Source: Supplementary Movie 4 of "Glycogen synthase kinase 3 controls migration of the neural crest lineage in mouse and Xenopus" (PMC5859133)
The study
The authors study the kinase GSK3 (two genes, GSK3a and GSK3b) in neural crest cells, using mouse and Xenopus embryos, explant cultures, gene deletion and inhibitors.

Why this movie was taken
It shows the genetic mutant, to be compared with a control filmed in the same dish (Supplementary Movie 3). Mouse cranial neural crest explants are cultured from embryos (standard method: e8.5 neural plates on matrigel). Genotype: pCAGG::CreERtm; GSK3a fl/fl; GSK3b fl/fl; Rosa mTmG/+. Tamoxifen activates Cre, which deletes both GSK3 genes and switches the reporter from membrane Tomato to membrane GFP, so Cre-positive mutant cells carry membrane GFP. The frames are a single greyscale panel, presumably that membrane GFP signal; the channel is not labelled. Live imaging in the study used a Nikon A1R microscope. No clock or scale bar is visible in the frames supplied; frame interval and scale are not stated. The movie was identified from its caption and file order.

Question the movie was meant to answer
How do the edges, protrusions and position of neural crest cells behave over time when both GSK3 genes are deleted?

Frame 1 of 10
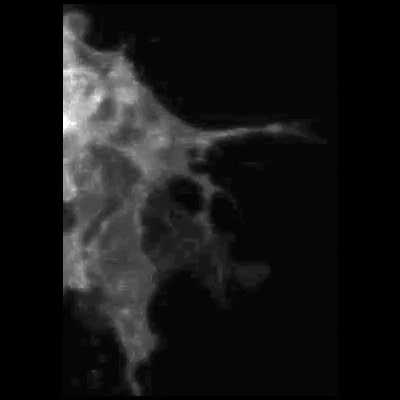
Cranial neural crest cells normally leave the neural plate border by loosening their contacts and crawling out over matrix. Rac-driven actin polymerisation pushes out broad, flat lamellipodia, adhesions to the matrix give traction, and the trailing edge retracts. GSK3, a kinase that restrains β-catenin, also acts on microtubule regulators and adhesion proteins in other migrating cells, so losing both genes could disturb edge polarity as well as cell fate. The movie probes how edges and cell positions change without either gene.

The signal is membrane GFP, which marks Cre-recombined cells; it reports recombination but does not itself show that GSK3 protein is gone. The mutant cells have already spread from the explant but remain joined as a sheet, brightest toward the explant, probably because cells are piled up there. At the margin, one cell sends out a long, thin process with a slightly splayed tip, and another group tapers into a narrow tail, while smooth concave edges between them suggest membrane under tension. Beyond them lies a flat, dim cell that, in the matching two-reporter recording, carries more Tomato than GFP. It probably recombined recently, because Tomato takes days to fade after Cre acts in other cells with this reporter [PMC4099177], so it may still hold GSK3. Dim ovals in the sheet contain GFP without extra Tomato and are probably cell bodies over nuclei, whereas the black gap at the edge lacks both reporters and is bare matrix. A single frame cannot tell whether these processes are advancing or are retraction fibres.

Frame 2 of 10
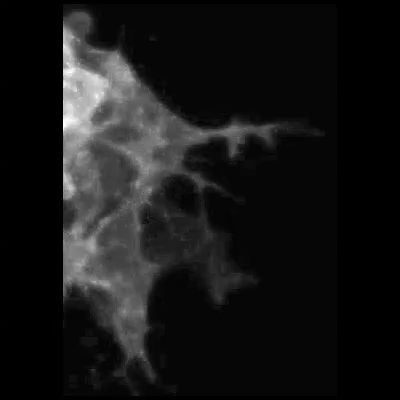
The mutant cells are remodelling their edges without moving the sheet outward. The long process keeps almost the same reach, but its shaft has thickened and put out two short side branches, both on the side facing the neighbouring protrusions. New outgrowth from the shaft means it is not just a passive retraction fibre, as the first note left open. Actin is probably polymerising at local sites along it, rather than in one broad lamellipodium at the tip.

Elsewhere, the tapering tail now ends in a fork around a dark gap, a neighbouring cell holds out a straighter, thin process, and the faint flat extension has drawn into narrower points. The smooth concave margin between protrusions has hardly shifted, consistent with cells still joined and under tension. Losing GSK3 might impair the microtubule and adhesion control that favours one stable front, but that is a guess: only the control can show whether this branching is abnormal.

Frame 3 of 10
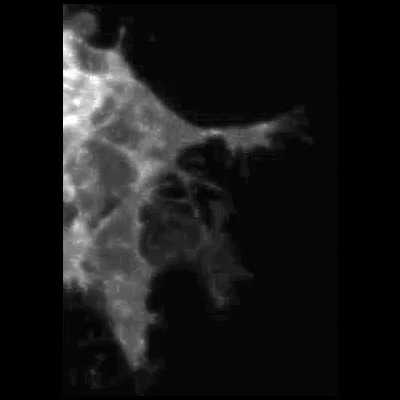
The mutant cells keep rebuilding their protrusions without gaining ground. The long process has lost its thin distal spike and ends slightly nearer the sheet, but its outer half is broader, with a ragged, splayed tip. The two discrete side branches have given way to an uneven sheet along the same flank. The process therefore still makes membrane, probably through actin polymerisation that filled in between the branches, but this spreading has not become forward travel.

The tapering tail has also shortened: its fork has faded to a dim residue beyond a blunter point on a broader body, which suggests that the prongs pulled back or thinned. In the gap beside the thin middle process, fine strands from the bright sheet now cross faint membrane, and could be retraction fibres or ruffles in a very thin lamella. The neighbouring dim cell, which carries both reporters, raises an upright lobe beside these strands, so protrusions of two differently labelled cells meet here. The smooth concave margin has barely moved, so adhesion and tension still appear to hold the sheet together while its tips turn over.

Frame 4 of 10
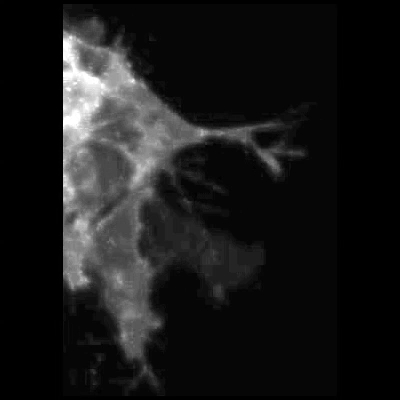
The mutant process that had flattened at its end has split again into separate branches. Its ragged outer sheet has given way to a long, thin upper arm and a stout, blunt lower arm carrying a side branch. The lower arm reaches beyond the previous flank, so new extension accompanied loss of the membrane between the arms. Local actin assembly probably persists at several competing sites, while the membrane between them retracts. The narrow shaft and smooth concave margin still hold their place.

In the neighbouring gap, the looped strands have been replaced by finer, roughly parallel projections from the sheet, several with free ends. They could be filopodia or retraction fibres left as the thin membrane withdrew. The dim two-reporter cell farther out has withdrawn its upright lobe, broadened its front into a rounded fan and gained a little ground. Because it still carries much Tomato, it may have recombined only recently and retain GSK3, so its lamella is weak evidence that cells lacking GSK3 can spread broadly. The tail's body is slightly shorter, with a thin fork again at its tip, consistent with repeated rebuilding or a strand left attached to matrix.

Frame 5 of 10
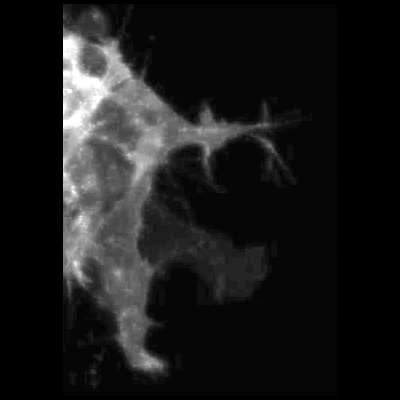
The mutant process has moved its protrusive activity back along its own shaft. The narrow neck that held steady in the last frame has widened and put out a blunt stub on its outer flank and a longer spike almost opposite. Branching is therefore not confined to the tip or to the flank facing the neighbours. New actin assembly has probably started at the neck, where side protrusion would usually be suppressed in a cell with one dominant front.

At the far end, the stout lower arm has thinned into a curved strand, probably drained of membrane while still attached near its end. The upper arm keeps its reach and carries a new upright spike. Most of the parallel projections in the gap have gone, so they were short-lived. The tail's fork has been replaced by a bright, sideways-turned foot slightly beyond its former blunt end, a modest local advance. The faint fan has scarcely moved.

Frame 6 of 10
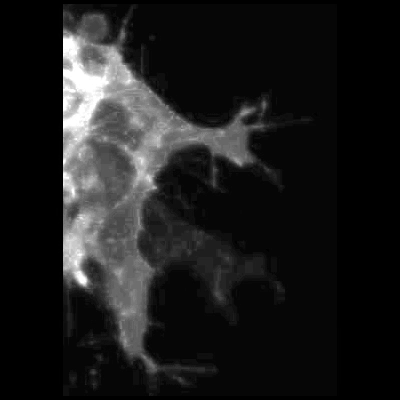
The mutant process has filled its outer shaft into a broad plate, but without reaching any farther. Membrane and probably cytoplasm have moved forward between the old branches, which mostly persist: the upper filament ends in the same place, and the lower strand still points to nearly the same place. The plate's front curves inward between these arms, as expected if the arms, at least the upper one, hold to matrix and the membrane between them is under tension. A new, stubby, hooked projection rises beside the old upright spike.

The outer stub on the neck has vanished, leaving a smooth edge, so that site of side protrusion did not last. The spike opposite it is now thin and straight with its free end unmoved, as a stalled protrusion or a retraction fibre would be.

The tail has lost its foot and its body has pulled back, yet thin prongs now extend well beyond it. The dim two-reporter cell has likewise drawn its fan into separate points, one of them farther out. Spreading and branching thus alternate out of step around the margin, with the sheet still in place.

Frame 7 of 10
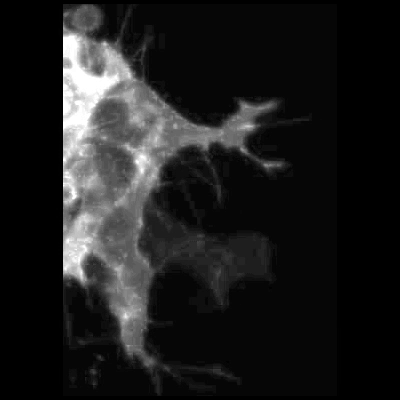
The mutant process has drawn its terminal plate back into thicker arms. The plate's lower flank has withdrawn, while the hooked stub and upright spike have given way to one stout branch directed outward. Below it, the strand has thickened and gained a bright, foot-like end, which has swung toward the upper arms, so that end is not firmly fixed. The thin upper filament still ends at the same spot although the plate behind it has withdrawn, so it is probably anchored to matrix.

The spike on the neck now curves and its free end lies farther out, so it has extended, probably as a growing protrusion.

The dim two-reporter cell has filled its front into a broad plate between its points, while its farthest point has pulled back. The tail's prongs have lengthened but its body has not followed. Fine branched filaments also rise from the margin nearer the explant. Local actin-driven protrusion evidently continues, but the smooth concave margin still holds.

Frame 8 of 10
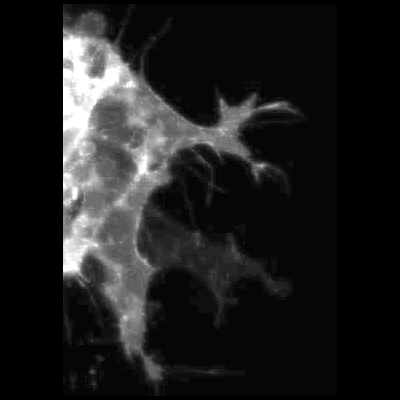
The mutant cells are trading broad membrane for narrow arms again, and so is the dim two-reporter cell beside them. The dim cell's front has collapsed from a rounded plate into a tapering arm with a small rounded end. That end lies beyond the plate's old edge, so one point gained ground while most of the front withdrew. On the long process, two spikes now rise from the outer flank and a bright, curved arm reaches almost to the end of the old thin filament, now barely visible. The lower arm has widened at its base, but its foot has pulled back and left a curved strand, perhaps still stuck to matrix.

The neck's spike is now kinked, with its base nearer the sheet and its free end little changed, so it may be partly attached.

The tail has refilled a bright foot, leaving one straight outer strand, and a filament near the explant has lengthened. The smooth concave margin persists and the cells still do not separate.

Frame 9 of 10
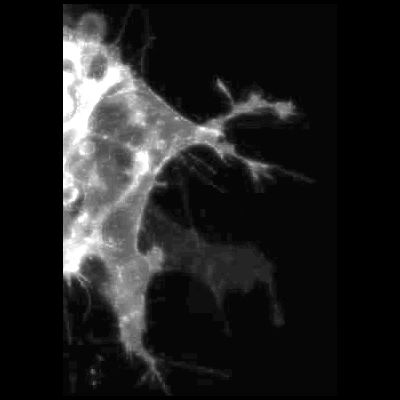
The long mutant process has split almost back to its neck, as the broad membrane joining its arms withdraws. The upper arm is now slender, with a single club-like side spike and a compact, bright foot near its former reach. The lower arm sends a straight, thin spike clearly beyond its old end. This may be the earlier curved strand straightened and extended, or a new filament. The bright patch at the new fork could be membrane folded or thickened as the web retracted. Actin assembly seems to persist at both tips, with neither arm taking over as the sole front.

The neck's kinked spike has given way to short, fine strands, and the margin behind them has smoothed into one arc, consistent with tension. Lower on this margin, the sheet pushes out a small, bright bulge onto the base of the dim two-reporter cell. That cell has refilled into a broad plate, its narrow tip now swung toward the tail, while the tail's foot has thinned into a fork beside its long straight strand. The filament near the explant has swung upright, its outer part dimmer. Protrusions keep changing direction, but the sheet stays joined and in place.

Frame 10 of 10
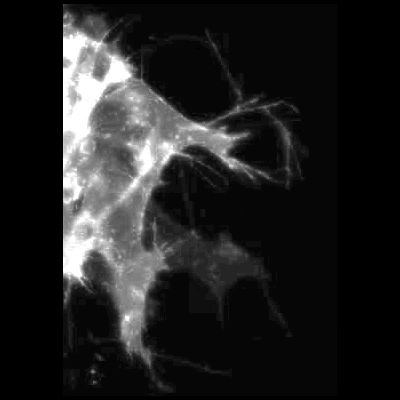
The long mutant process has emptied its upper arm into thin strands while membrane refills the fork at its base. The arm's bright foot is gone. A slender filament now curves from it down to near the lower arm's tip, and the club-like side spike has become a filament more than twice as long, with a faint bent strand near its end that could be its own or from the explant margin. Such long reach suggests rapid filament growth, though strands left or swept sideways by withdrawing membrane are also possible. At the fork, the neck has widened and put out a new stout spur between the arms. The bright patch there has dispersed, which fits folded membrane being spread again. The lower arm's straight spike has shortened and split, so that advance was brief.

The margin's smooth arc now breaks at a corner where fine strands pull off, probably at adhesion sites, and the sheet's bulge bristles with short spikes over the dim cell's base. The tail's fork has become one curved strand beside the persistent straight one. The dim cell has narrowed, with a thin tip slightly farther out.

Across the movie, these cells remain joined and gain little ground despite constant protrusion, consistent with poor coordination of one front. In the same dish, one control cell advanced its front far over the same frames, but other controls stayed near their places, so the contrast is suggestive only.

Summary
Neural crest cells normally crawl by extending actin-driven membrane, gripping the matrix and retracting the rear. GSK3 can influence this through microtubules, adhesions and β-catenin. Here membrane GFP marks recombined cells, not GSK3 loss itself. No clock is shown, so times are frame numbers.

In frame 1 the GFP-bright cells already form a joined sheet with one long thin process and a tapering tail. Beside them lies a flat, dim cell that carries more Tomato than GFP. From frames 2 to 5 the process branches, flattens, splits again and sprouts from its neck. The small process beside it withdraws, so the inner margin has moved back toward the explant by frame 6, when the long process fills into a plate. This web breaks into arms in frames 7 to 9 and leaves long filaments, with a refilled fork, in frame 10. The tail and the dim cell also alternate between broad membrane and strands. The sheet's smooth outer flank persists, suggesting tension, and the sheet gains little ground.

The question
This movie answers the question partly. The edges are very active: the bright process exchanges broad membrane for thin branches in frames 3, 4, 6, 7, 9 and 10. Several protrusions coexist on one process, and none becomes a lasting front. Position changes little: the long process ends about one-eighth of its first length nearer the explant, and the tail's body also ends slightly shorter. The dim cell gains only a narrow tip, and its fans in frames 4, 5, 7 and 9 say little about full GSK3 loss because it probably recombined recently.

The control filmed in the same dish offers a limited comparison. One Tomato-only cell pushed its front forward by at least half the length of the mutant process while its rear stayed near its starting place. Other control cells moved little, and a lone GFP cell kept its place. That fits reduced motility in the mutant, as the authors' caption states, but so few cells at different densities cannot establish it. More cells, a known time interval and proof of deletion are needed.

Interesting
First, thin strands outlast or replace broad membrane, ending as long curved filaments in frame 10. One filament kept its end at the same spot from frame 5 to frame 7 while the membrane behind it filled and withdrew, so it was probably anchored. The neck spike instead moved its end between frames 6 and 7, so some strands extend. I am confident of the pattern but not the mechanism. Faster imaging of F-actin with an adhesion marker such as paxillin would separate growth from retraction.

Second, the outer flank nearest the sheet keeps a smooth concave arc while the tip beyond it is rebuilt, interrupted only by a brief stub at the neck in frame 5. A contractile actin cable between adhesions could hold it. I am moderately sure it is under tension. Laser cutting, myosin imaging or blebbistatin would test this.

Third, reporter levels separate the cells. The dim cell has about 0.6 units of GFP signal per unit of Tomato in frame 1, against about 5 in the bright sheet and almost none in controls. Recent recombination is the likeliest reason, since Tomato takes days to fade in other cells with this reporter [PMC4099177]. The general brightening is different: GFP in the explant and Tomato in the controls both rise by about two-thirds over the ten frames. A shared imaging or culture effect explains this better than new recombination. Staining single cells for GSK3 after filming would show which have lost it.

